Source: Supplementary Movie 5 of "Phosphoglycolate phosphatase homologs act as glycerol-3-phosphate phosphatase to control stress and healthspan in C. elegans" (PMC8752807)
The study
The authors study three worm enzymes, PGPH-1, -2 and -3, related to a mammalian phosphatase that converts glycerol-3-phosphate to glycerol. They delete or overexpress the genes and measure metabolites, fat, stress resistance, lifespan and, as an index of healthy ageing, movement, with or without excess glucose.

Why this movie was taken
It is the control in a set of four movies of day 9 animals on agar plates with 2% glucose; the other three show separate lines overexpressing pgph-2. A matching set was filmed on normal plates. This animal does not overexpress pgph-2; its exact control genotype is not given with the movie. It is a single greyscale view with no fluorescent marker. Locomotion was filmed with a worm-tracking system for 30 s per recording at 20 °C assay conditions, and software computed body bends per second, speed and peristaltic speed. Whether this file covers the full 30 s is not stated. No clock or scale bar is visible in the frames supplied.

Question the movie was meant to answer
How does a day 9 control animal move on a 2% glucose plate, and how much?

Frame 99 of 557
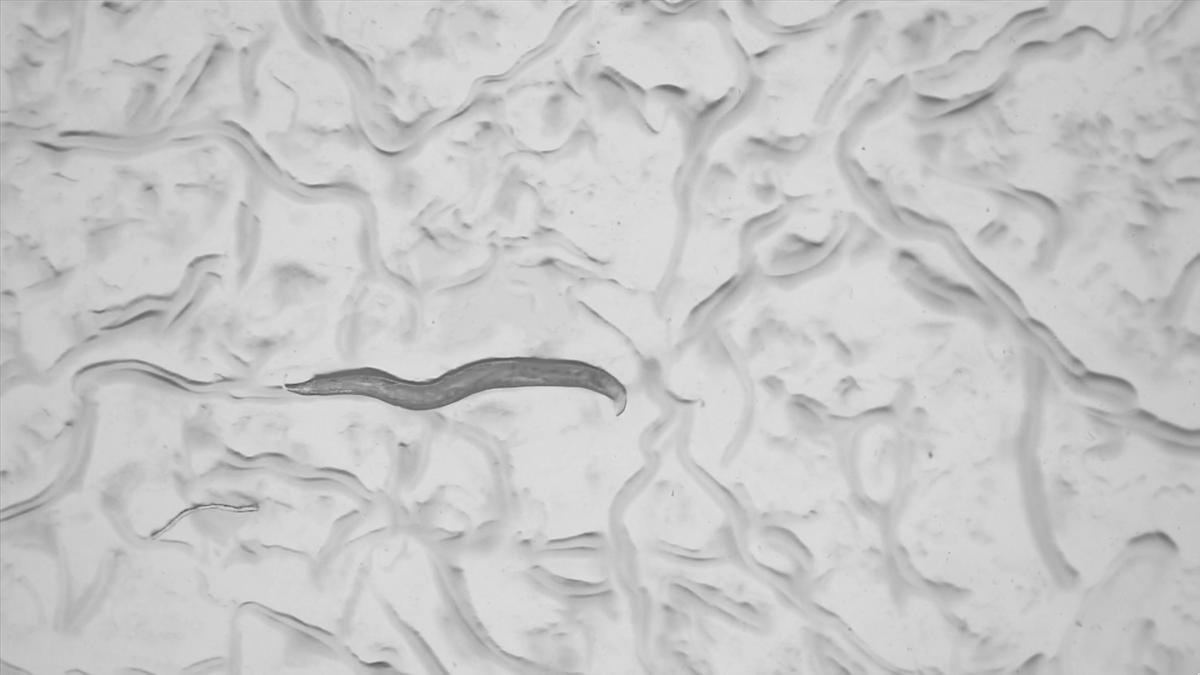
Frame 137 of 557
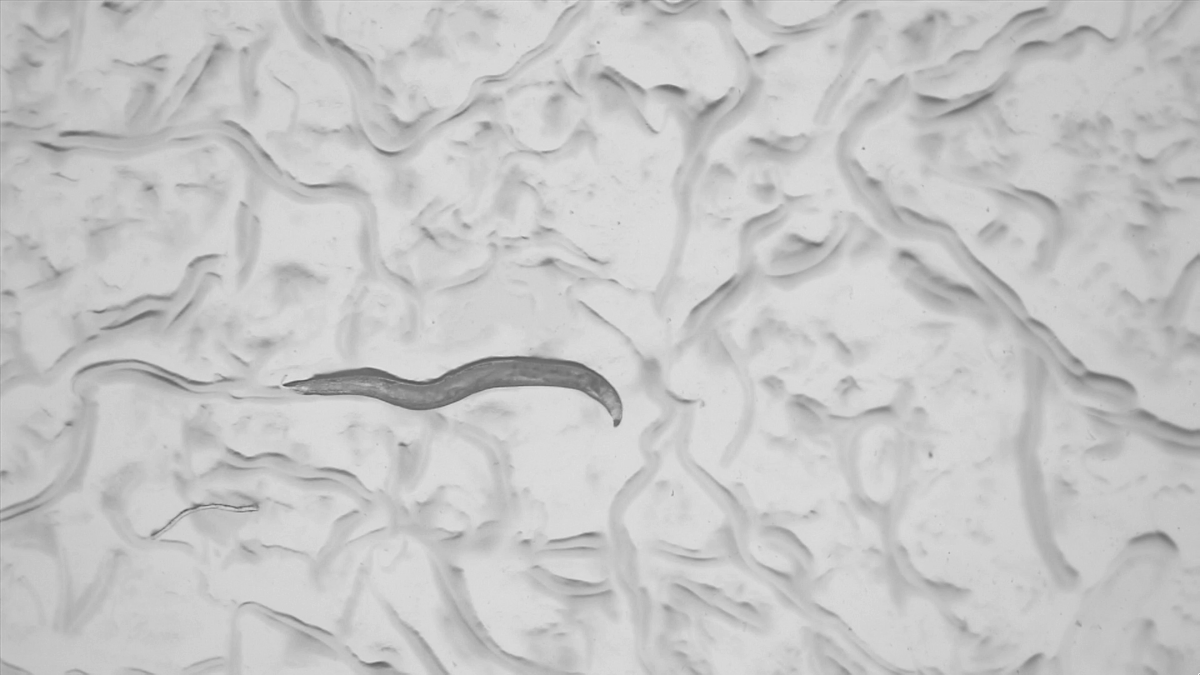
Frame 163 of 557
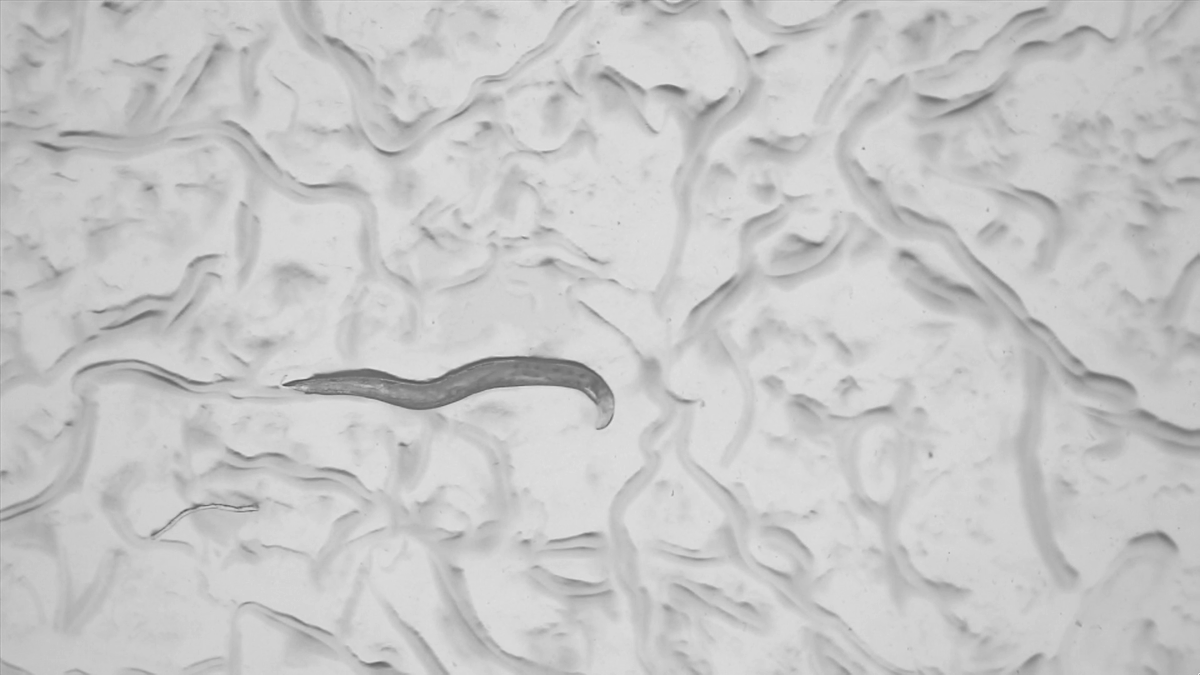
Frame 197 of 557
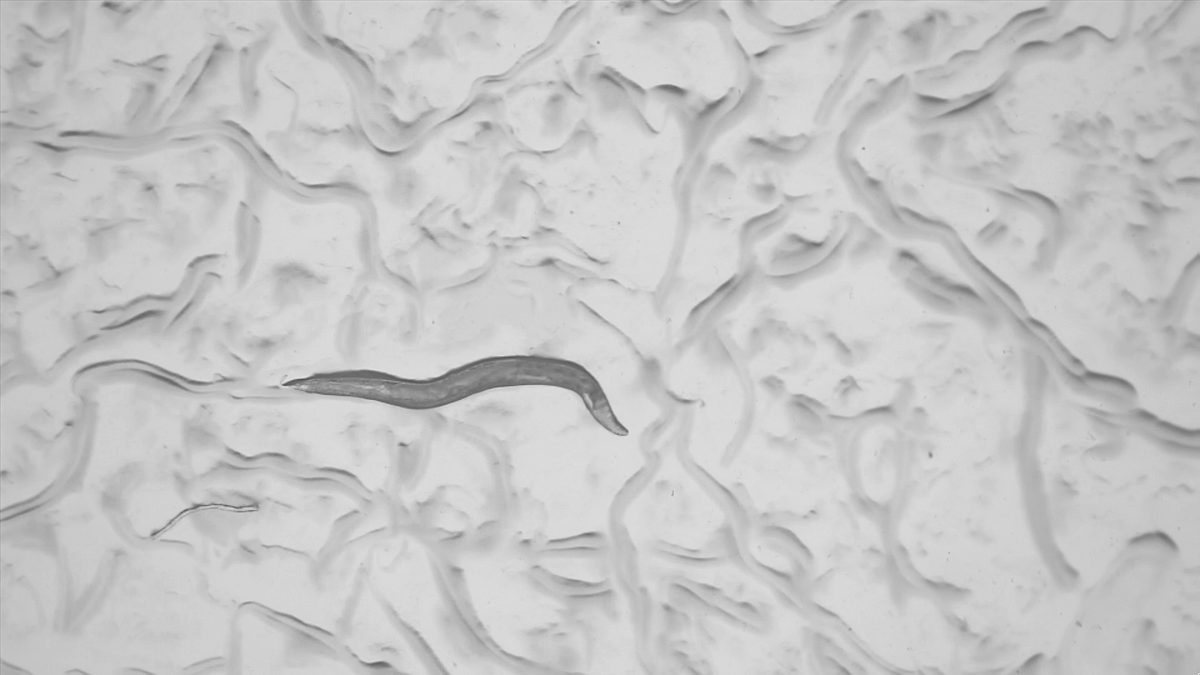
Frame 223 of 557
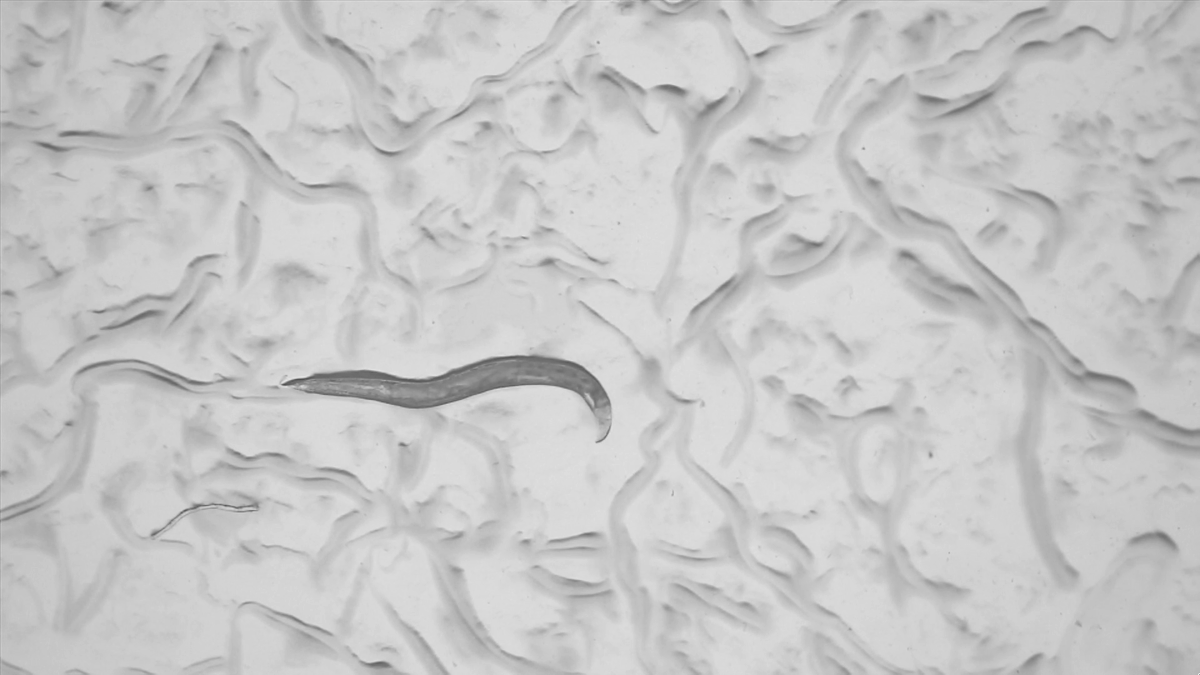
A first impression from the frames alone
A faster, roughly regular head-tip rhythm appears nested inside one very slow head-neck cycle. Seen: the neck stays bent to one side while the tip repeatedly opens and re-hooks. Openings peak near frames 128, 197 and 255, roughly 60-70 frames apart, with a weaker change around 302-318, and then the hook is mostly held. Meanwhile the head as a whole goes from its first side (frame 1) to the other and back (frame 541) only once. Established knowledge: in other worms, fast head casts can ride on a slower undulation when crawling slows. Inference: in this old animal the fast head oscillator may keep its rhythm while the body cycle is almost stalled. Fading tip amplitude before trunk bending resumes could mean the two rhythms interact. The earlier notes treat the swings as separate events and do not ask whether they are periodic. Only three clear peaks were sampled, so periodicity is tentative.

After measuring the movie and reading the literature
Old worm's head keeps casting while body stalls
In an old, almost stationary worm the front of the head swings out and back three times while the neck stays bent and the body hardly moves; this looks like the head casting already known from slow worms, and three uneven swings do not show a clock-like rhythm.

A regular head rhythm inside the stalled body cycle is not shown: there are 3 swings in 1 animal, with unequal intervals. What is shown is that the front of the head moves on its own while the neck and body barely do.

A crawling worm normally sends each head bend back along the body. This day 9 control on 2% glucose hardly crawls: over the film its head sweeps from one side to the other and back once. With the neck held bent, the front of the head opens and re-hooks 3 times, near frames 121, 197 and 249, by 25-56 degrees (centreline in all 557 frames). The neck and fore-trunk show 3.5-3.9 degrees of fast variation against 12-13 at the head. The segment behind the tip follows about four frames later, so it is not the tip alone. The background is steady to 0.1 pixel, and compression makes motion step but cannot make swings lasting tens of frames.

The intervals are about 76 and 51 frames, the supposed fourth event is slow re-bending, and the swings do not fade steadily. Noise matches the autocorrelation in the stated window; only a hand-picked window looks better than chance.

Among 5 other films, 1 clearly repeats it: the sluggish day 9 control on ordinary plates makes 17 such swings, so glucose is not necessary. Their intervals run from 28 to 78 frames; they are slightly more even than noise (p=0.052) but have no autocorrelation peak beyond noise. Against a general rule, a third sluggish worm shows no obvious train in sparse frames, and this worm stops casting while still slow. Two crawling worms mostly send bends down the body; one film was not traced.

The best reading is ordinary head casting. Kaplan and colleagues define casts as head bends that do not reach mid-body and show more of them when the body cycle slows or the worm dwells. Shingai and colleagues followed worms to day 10 of adulthood and found small head-end movements more stable than the head's deviation from the body wave. The source paper plots only body bends, speed and peristaltic speed, in the main figures and in the supplementary figure for this experiment.

What is left is one more example: casting seen in 2 day 9 controls, hidden from body-bend counts. Age, glucose and neural drive as causes are untested here.

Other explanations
1. Aborted body bends that fail to pass the neck: about 0.12. FOR: ~4-frame backward lag into the next segment. AGAINST: the neck holds its bend and moves later on its own slow cycle; the published work treats casts as a distinct class. Video alone cannot fully separate the two.
2. A clock-like head oscillator with a fixed period: about 0.08. FOR: autocorrelation peak at 63-71 frames in a hand-chosen window; in Movie 1 the 17 intervals are somewhat less variable than in filtered noise, CV 0.30 against a noise median of 0.42, p=0.052. AGAINST: 2 unequal intervals and no fourth beat here; Movie 1 intervals run from 28 to 78 frames and its autocorrelation is no better than noise, p=0.64-0.73.
3. Mostly out-of-plane nose rolling: about 0.04 as the whole cause, likely a contribution. FOR: dark nose phases. AGAINST: the outline swings by tens of degrees.
4. Compression or stage artefact: about 0.01. AGAINST: background fixed to 0.1 px or less, swings last tens of frames.
Interaction between the two rhythms: cannot be judged from one train; the proposed steady fading is not there.

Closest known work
Nearest: PMC7014571 (Kaplan 2020; passages read): ~1 Hz head casts nested in phases of ~0.5 Hz propagated bends; slower body cycles and dwelling increase casting; title experiments assign casts to SMD neurons and body bends to ventral cord neurons. Same: short-range head swings on a held slow bend in slow worms. Differs: young adults (neural recordings in 1-day adults), many animals, known timing. Left as new: only that it is seen in 2 day 9 controls, one on glucose.
PMC3604732 (Shingai 2013; passages read): L4 to A10; the regular head-swing peak declines with age, while small head-end movements are more stable than the head's deviation from the body wave. Same: separable head-tip movement persisting in old worms. Differs: crawling worms off food, trace-length histograms, 3 images/s, no glucose. This already covers much of the ageing idea.
PMC5780042 (Fouad 2018; passages read): head and tail can undulate at different frequencies when neck coupling is interrupted. Differs: there the tail is the faster part, under manipulation.
PMC4880447 (Hums 2016; listing only): regular undulation versus flexible turning.

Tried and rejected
Whole-movie background mask left spurs, replaced. First angle script failed, rerun. Periodicity: looked good only in the 90-300 window, not in the stated or full window. In Movie 1 autocorrelation p=0.64-0.73, interval-CV p=0.052: not accepted as clock-like. 302-318 as a fourth beat: rejected. Steady fading: rejected. Movie 7 centreline: rejected, jumped onto lawn marks. Conversion to seconds not made: no clock, files of 235 to 826 frames.

